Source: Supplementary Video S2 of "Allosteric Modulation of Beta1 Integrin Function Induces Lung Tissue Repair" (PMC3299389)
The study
The authors treat cocultures of human lung fibroblasts (CCD-8Lu) overlaid with NCI-H441 lung epithelial cells with porcine pancreatic elastase (PPE), as a model of emphysema-type injury, and test the role of beta1 integrin using antibodies.

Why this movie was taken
It is the elastase-only condition (PPE, 0.6 U/mL) in a set with an untreated control and elastase plus the antibody JB1a. Cells on a collagen-I-coated flexible membrane were cyclically stretched (2–10%, 1 Hz) for up to 6 h under a confocal microscope (×10 lens). Green: nucleic acid dye for cell tracking (Sytox green in the caption, Syto 16 in the methods). Blue: Alexa Fluor 647-labelled actin monomer loaded into the cells, used to follow actin assembly. Red: PhiPhiLux, a caspase 3/7 activity reporter. Single panel, 9 frames; methods give 1-min acquisition intervals, but the interval between these frames is not stated. The printed clock and scale bar are hard to read.

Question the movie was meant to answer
Do the actin signal, the caspase signal and the cell layer change over time in stretched cultures given elastase, and if so where?

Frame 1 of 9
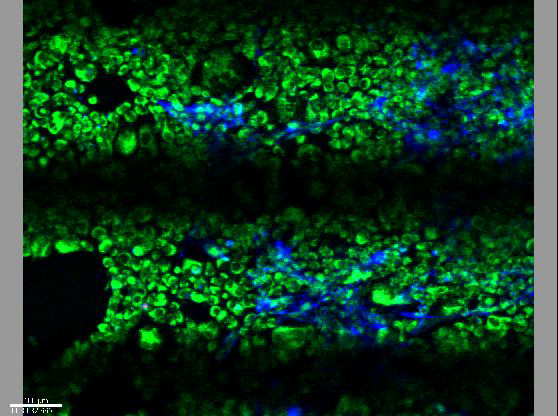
This coculture models the distal lung wall: fibroblasts lie on a stretchable collagen-coated membrane beneath lung epithelial cells. Each cell grips matrix or neighbours through adhesions, including beta1 integrins, that pass the load of each "breath" to actin. Cells normally reinforce and rebuild actin under such load. Elastase, a protease, can cut matrix and surface proteins, so the experiment asks whether cells that lose anchorage reorganise actin, detach or enter caspase 3/7-driven death.

At this point the layer is still crowded with small, rounded cells, many stained as rings by the nucleic acid dye. Nearly all are labelled, which suits a permeant dye such as Syto 16; if it is Sytox, it would instead imply widespread membrane damage. Labelled actin is concentrated in patches, with strands running between the rounded cells. These may be elongated fibroblasts carrying tension, though uneven loading of the monomer could also explain the patchiness. The layer already has cell-free gaps, the largest with a sharp, curved edge, but without an earlier frame they cannot be blamed on elastase. The dim bands between cell strips are probably membrane out of focus, not lost cells. Caspase reporter is almost absent, apart from a possible speck near the large gap, so there is little sign of apoptosis yet.

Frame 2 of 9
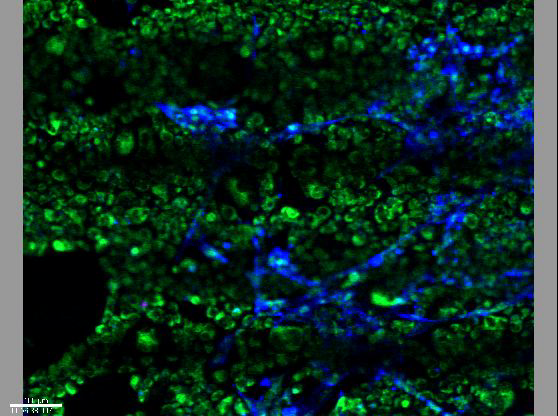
The cell layer has stayed anchored over this interval: the large gap keeps its curved edge, and the main actin patches stay in place beside the same rounded cells. Cells now fill much of the formerly dark middle band, while others fade in strips that were bright. Cells could not repopulate a strip this way without migrating in, so this supports the earlier reading that the bands were out of focus. The stretching membrane probably rises and falls during each scan. The second gap near the lower edge may likewise have just come into view.

Labelled actin now forms longer, branching strands linking the patches, as expected of fibroblasts joined into a load-bearing network beneath the epithelium. Some strands were already partly visible, so a better-focused fibroblast plane could explain much of this; new assembly is possible but unproven. The caspase reporter remains a single speck near the large gap, so elastase and stretch have not yet triggered visible, widespread apoptosis.

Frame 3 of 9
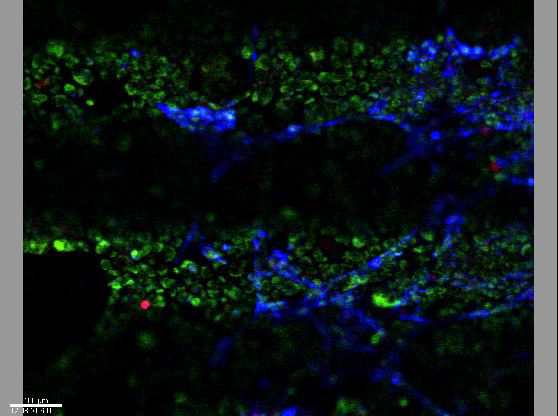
The speck beside the large gap now stands out as a compact spot in the caspase 3/7 channel, but this step is weak evidence that caspase has just switched on. The spot was already there in both earlier frames, and its roughly fivefold rise comes together with a rise of about fourfold or more in caspase-channel signal relative to nucleic acid dye in cells across the whole field. A change of detection or display level explains such a uniform jump more simply than every cell cleaving the reporter at once. PhiPhiLux fluoresces once cut, and executioner caspases typically switch on steeply in single cells, so the spot is probably a cell that was already caspase-positive, or debris holding the reporter; it also carries actin-channel signal. Fainter spots at the far left and among the actin strands on the right may likewise have been lifted into view.

The layer has not detached: the gap keeps its edge, and the middle band darkens just as the upper band sharpens, again fitting membrane movement. The actin patches and strands hold position, so fibroblasts keep their network without clear new assembly or collapse.

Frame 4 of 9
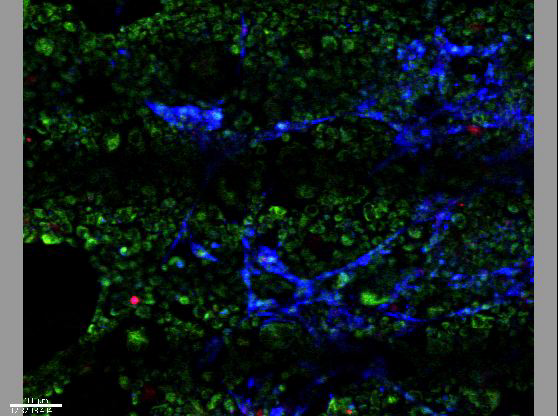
The epithelial sheet probably begins to yield slightly at its free edges, while the rest still holds as a load-bearing layer. Rounded cells and actin strands shift together by about one cell width, so most of this movement is the whole membrane. Beyond that shared shift, the large gap's upper margin has drawn back by about half a cell, and the shallow side of the gap at the top, already visible earlier, by about two cells. The large gap's inner edge and the narrow bridge of cells below it stay put. Smooth borders suit cells pulling along a free edge, but elastase need not have opened them, and such small steps could include some distortion from the moving membrane. Cells now show between the actin strands where the middle band was almost black, again supporting lost focus there rather than lost cells.

The fibroblast network keeps its branch points. Its lower strands look crisper while others fade, so net actin assembly remains unproven. The caspase-positive spot near the large gap stays compact and bright, without obvious spread to its neighbours. Of the faint spots among the right-hand actin, one disappears and another persists and brightens, so they are weak evidence of new deaths.

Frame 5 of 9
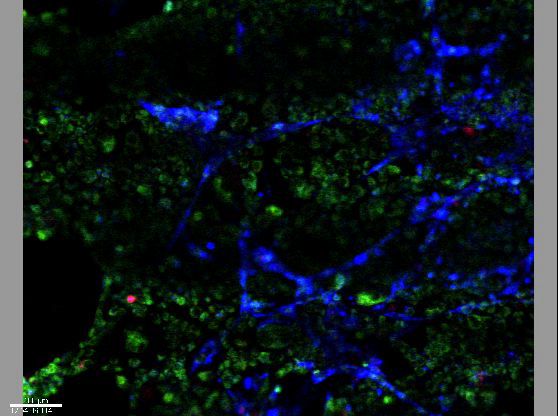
The epithelial sheet keeps giving way a little at its edges: beyond the shift it shares with the rest of the layer, the large gap's upper margin recedes by up to another cell width and its upper corner rounds, its inner edge by about half a cell, and the top gap widens by about one cell. The same margins moved the same way before, so slow loss of anchorage is likelier than membrane wobble. The bridge is intact, and its far end brightens and crowds. Cells reappearing through the middle band while those above dim still reflect focus.

The fibroblasts keep their network under load, and more of its continuity shows. A long process running down from the upper-left actin patch links a faint stretch to a fragment seen earlier, and joins the strand crossing to the right. Both parts were already in place and nearby cells sharpen too, so focus explains this better than rapid assembly. The diagonal strand on the right looks thinner and beaded, but nearby cells fade with it, so collapse is not shown.

The caspase-positive spot near the large gap persists, as does a weaker one among the upper-right actin; both shift with their neighbours and so are still held in the layer. A faint spot now also shows on the bridge. Apoptosis, if real, remains scattered.

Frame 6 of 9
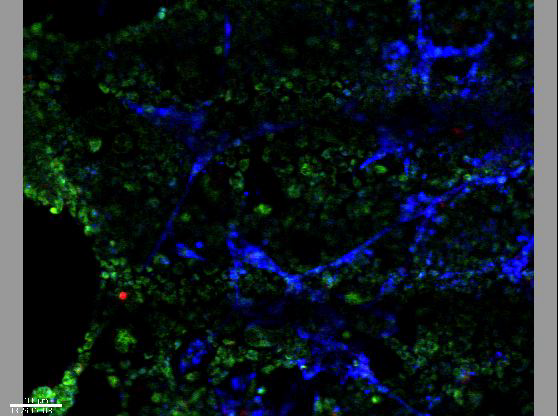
The epithelial sheet's retreat suddenly speeds up: the small recession of its edges becomes a clear local loss of anchorage. Cells that lay along the large gap's upper margin are gone from that place, and the margin sits three to four cell widths higher, rounded and lined with crowded, bright cells. The bridge below has bowed away from the gap but is unbroken. Cells nearby shifted only about one cell width, so whole-membrane movement cannot explain this, and the new edge is sharp, which argues against blur. Tension in the sheet, carried by cell-cell junctions, would round up such an edge once its adhesions give way. Elastase could have weakened them, but stretch alone might too.

The retracting rim shows no general rise in caspase 3/7 signal relative to cells deeper in the layer, only a faint speck on the bridge, so release does not appear to require widespread apoptosis. The brightest caspase-positive spot still moves with its neighbours. The fibroblasts keep their main branch points, but the strand from the upper-left patch no longer reaches the fibroblasts to its right. The patch and a lower cross-strand fade as well, so focus may account for much of this and actin disassembly is unproven.

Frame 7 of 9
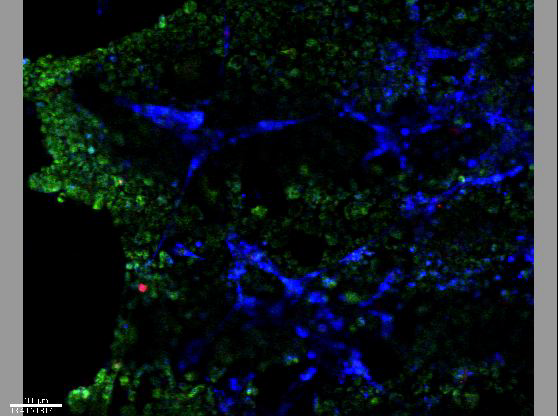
The epithelial sheet is now retracting on several sides, which strengthens the case that it has lost anchorage. Its left flank, which reached past the field edge, has become a free, scalloped margin; the top gap's edge has advanced inward, and the bridge has swung toward the main sheet, narrowing the gap behind it. Cells between these edges are packed much more densely, as expected if tension carried through intact cell-cell junctions gathers a poorly anchored sheet. Elastase cutting matrix or adhesion proteins could cause this, but stretch alone remains possible.

The caspase-positive spot and the adjacent rim travelled two to three cell widths, while nearby actin patches barely moved. The epithelium is therefore probably sliding over fibroblasts that remain attached. The rim carries a few faint specks but its caspase signal, relative to the cell dye, is no higher than deeper in the layer.

The upper-left actin patch has brightened again, so its dimming was probably focus. Its rightward strand nevertheless still stops short of the star-shaped fibroblast, with both ends now sharp, so this link has probably parted or pulled back. The long diagonal strand is also interrupted and the lower-centre actin is more beaded; fibroblasts may be losing tension there, though uneven focus could contribute.

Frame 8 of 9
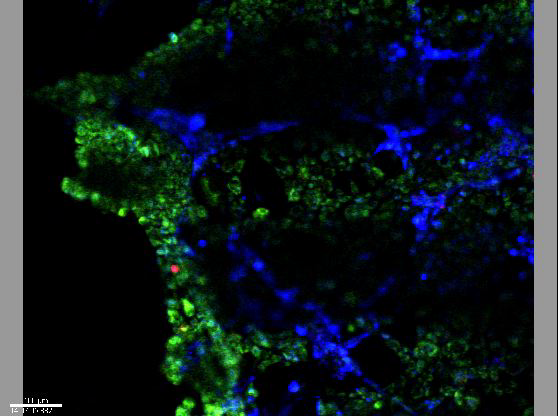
The epithelial sheet keeps retracting, and cells are probably piling up behind its free edge. The margin beside the large gap moved inward by roughly three to five cell widths, most at its lower end, where cells now form a thick, crowded rim. A bright cell deeper in the layer barely moved, so the sheet is being compressed from its edge. On the upper left, the margin has drawn out into a faint, tapering tongue, perhaps a last point of attachment. This fits junctional tension outlasting matrix adhesion; elastase as the cause remains an inference.

The upper-left fibroblast and the star-shaped one on the right stay almost in place, supporting sliding over an attached layer, and the link between them remains broken. Lower-centre actin is now fragmented into rounded bodies and its side strands are lost, so fibroblasts there may be detaching, although nearby cells dim too and blur contributes.

The brightest caspase-positive spot is carried about four cell widths with the rim. A second, weaker one now shows in the lower rim, probably the speck seen earlier on the bridge, gathered in with it. The rim as a whole is no richer in caspase signal, so retraction continues without widespread apoptosis.

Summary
Fibroblasts and overlying epithelial cells carry cyclic stretch through adhesions, junctions and actin. The clock is barely legible; if its hours are read correctly, the movie spans close to three hours, with gaps of many minutes between frames. Frame 9 repeats frame 8 exactly, so the record ends there. Through frame 3 the sheet's edges held. In frames 4–5 the margins of two gaps receded by about half to two cell widths. At frame 6 the large gap's upper margin jumped back three to four cells, and by frames 7–8 the sheet was retracting on several sides into a crowded rim, probably by junctional tension outlasting matrix anchorage. Fibroblast landmarks moved little, so the epithelium apparently slid over them, while some actin strands parted or fragmented. A caspase-positive spot beside the gap was present from the start; its brightening at frame 3 coincides with a field-wide jump in that channel. Elastase could have weakened adhesions, but this movie alone cannot separate it from stretch.

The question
The cell layer clearly changes: its left side around the pre-existing gaps yields slowly from frame 4, fast from frame 6, while cells deeper in the layer move less. Gaps also widen, and cells gather into clumps and cords, in the untreated and JB1a movies, so retraction is not specific to elastase; the broad compacted rim is seen only here, but one field per condition cannot show that elastase caused it. Actin strands look more continuous from frames 1 to 5, which focus could explain. From frame 6 the upper-left fibroblast loses its link to the right, and by frame 8 the lower-centre strands are fragmented or lost. Actin covers more of the field than in the other two movies already at frame 1, so this difference need not be a response during recording. Caspase signal remains in scattered spots, one bright throughout and a weaker one in the rim by frame 8, with no general rise in retracting cells. The untreated and JB1a movies show neither a comparably bright lasting spot nor the field-wide step, so brightness cannot be compared safely between conditions.

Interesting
First, the epithelium seems to slide over fibroblasts (frames 6–8), suggesting that cell-matrix or interlayer attachments fail before junctions. By contrast, neutrophil elastase, a different enzyme, cuts E-cadherin and makes bronchial epithelial cells separate from each other (PMC5067913). I am fairly confident of the relative movement, less of the cause. Label each cell type separately, image in depth, and stain beta1 integrin, E-cadherin and collagen; laser-cutting the rim would test its tension.

Second, the caspase-positive spots travel with the sheet rather than being shed, and most retracting cells show no added caspase signal. Detachment may therefore not need apoptosis. Confidence is moderate, since spots could be trapped debris and death could follow later. Test with a caspase inhibitor, cleaved caspase-3 staining, fixed detection settings and longer recording.

Third, fibroblast processes part, shorten or bead during retraction (frames 6–8). They may lose tension when the sheet above releases, or be cut loose by elastase directly. Confidence is fair for the upper-left link, which stays broken when its ends are sharp, and low elsewhere because of blur. Image a filament reporter with focus correction, with fibroblasts alone, and with elastase or stretch applied separately.

